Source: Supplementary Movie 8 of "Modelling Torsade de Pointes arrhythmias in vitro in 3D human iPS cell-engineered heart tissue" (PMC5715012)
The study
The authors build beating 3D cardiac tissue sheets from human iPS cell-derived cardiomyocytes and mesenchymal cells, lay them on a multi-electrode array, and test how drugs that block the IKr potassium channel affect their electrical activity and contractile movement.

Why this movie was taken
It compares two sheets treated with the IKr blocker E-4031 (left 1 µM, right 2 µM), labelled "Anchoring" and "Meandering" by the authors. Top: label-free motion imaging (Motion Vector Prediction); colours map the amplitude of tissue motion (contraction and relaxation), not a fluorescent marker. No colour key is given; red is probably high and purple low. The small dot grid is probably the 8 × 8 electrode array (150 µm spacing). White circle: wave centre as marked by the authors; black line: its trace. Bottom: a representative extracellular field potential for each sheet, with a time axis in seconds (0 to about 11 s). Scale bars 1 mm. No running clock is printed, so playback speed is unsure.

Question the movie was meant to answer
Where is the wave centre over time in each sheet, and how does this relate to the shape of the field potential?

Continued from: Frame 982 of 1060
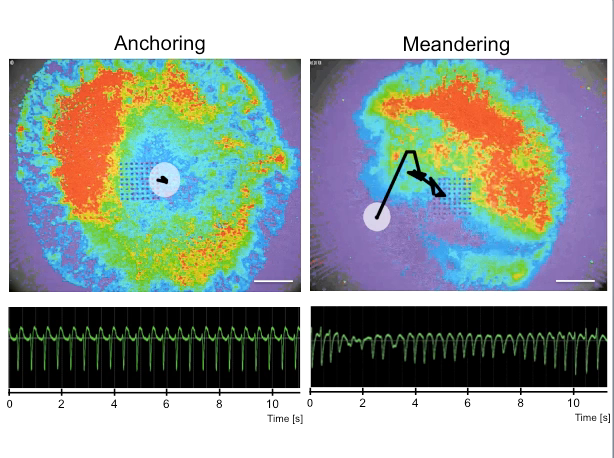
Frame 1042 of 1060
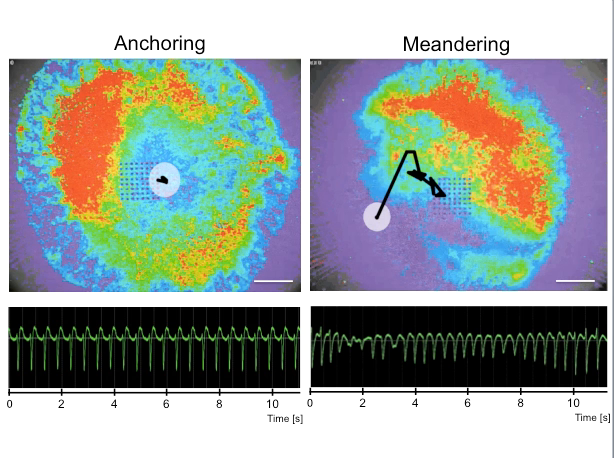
Neither sheet visibly changed: both wave centres and both contraction patterns match frame 982. The maps are held at their last step, so this does not show that the meandering wave settled after its long jump.

Over the movie, the anchoring core stayed within about 0.25 mm, while the motion around it ran repeatedly through the same few phases. The meandering core ranged over nearly 2 mm, first beside the electrodes and later far from them. The uniform anchoring spikes fit a wave that passes the electrode by much the same path each turn. The changing meandering spikes fit a wave whose path keeps shifting: in simulated spirals, electrodes at the pivot record low, broad deflections and those farther out sharp ones (PMC4234245). Single spikes cannot be paired with single core positions here, because the printed trace comes from an earlier stretch of the recording than the later maps.

Uneven recovery under IKr block probably lets the tip wander, but with one sheet per dose, the difference cannot be credited to E-4031 concentration rather than to tissue structure.

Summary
In each sheet, gap junctions pass excitation between cardiomyocytes, calcium release makes them shorten, and potassium currents reset them. E-4031 slows that reset by blocking IKr, which probably leaves recovery uneven and lets a wave circle back into recovered tissue. Marked centres in low-motion tissue fit re-entry around a quiet core. The anchoring core stayed within about 0.25 mm, while motion around it cycled through the same patterns every four to five maps (1, 259, 562, 796), as phases of a beat would. The meandering core looped beside the array until about frame 202, jumped 0.55 mm and came back (262–322), then moved outward and shuttled 0.3–0.7 mm from the array (442–856). It then jumped about 0.7 mm (886) and 1.9 mm (982). Maps from frame 202 to 442, and from 886 on, recur in the authors' Supplementary Movie 7 of the same sheet, where neighbours are 0.1 s apart. A beat lasts about 0.4 s, so from frame 202 on the tracked wandering fits into about 1.7 s. Supplementary Movie 7 labels this wave counterclockwise.

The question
The movie answers the first part clearly and the second only in general terms. The anchoring core stays at one edge of the array (frames 1, 502, 1042), whereas the meandering core leaves the array and travels nearly 2 mm (262, 502, 886, 982). Uniform anchoring spikes, 2.0 per second, fit a steady wave path past the electrode. The meandering spikes, 2.6 per second, shrink and distort at about 1.2–2 s and 3.2 s and are deepest near 10 s, as expected when a core moves toward and away from an electrode. The printed 11 s trace matches an earlier part of Supplementary Movie 7, ending roughly 3.6 s before the map of frame 202. It is therefore representative, not simultaneous, and no spike can be tied to a core position. The recording electrode is not marked either.

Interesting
First, the meandering sheet went almost still (frame 922) before the core jumped to another side (982). In Supplementary Movie 7, this lies near a pause of about 0.55 s between spikes. Motion then fills the sheet, a quiet region is back near the electrodes within about 0.5 s, and beating continues. I think a turn was delayed, perhaps by refractory tissue, and the wave then resumed, with moderate confidence; the sheet was not seen to stop. Recording motion and voltage together at high speed would show whether the wave broke or simply took a longer path.

Second, the strongest motion in the anchoring sheet kept to one sector at every phase (259, 502, 1042). That tissue may be thicker or richer in myocytes, or simply freer to move. The pattern is clear but its cause is not. Staining for troponin and mesenchymal cells after imaging, with calcium imaging beforehand, would separate these.

Third, the meandering core moved up to 0.5 mm within a quarter of a beat and returned (262, 322). Part of its path may be the tip circling within each turn, and only part a drift between turns. Comparing core positions at the same phase of successive beats would separate the two, and repeats of each dose would test whether concentration matters.

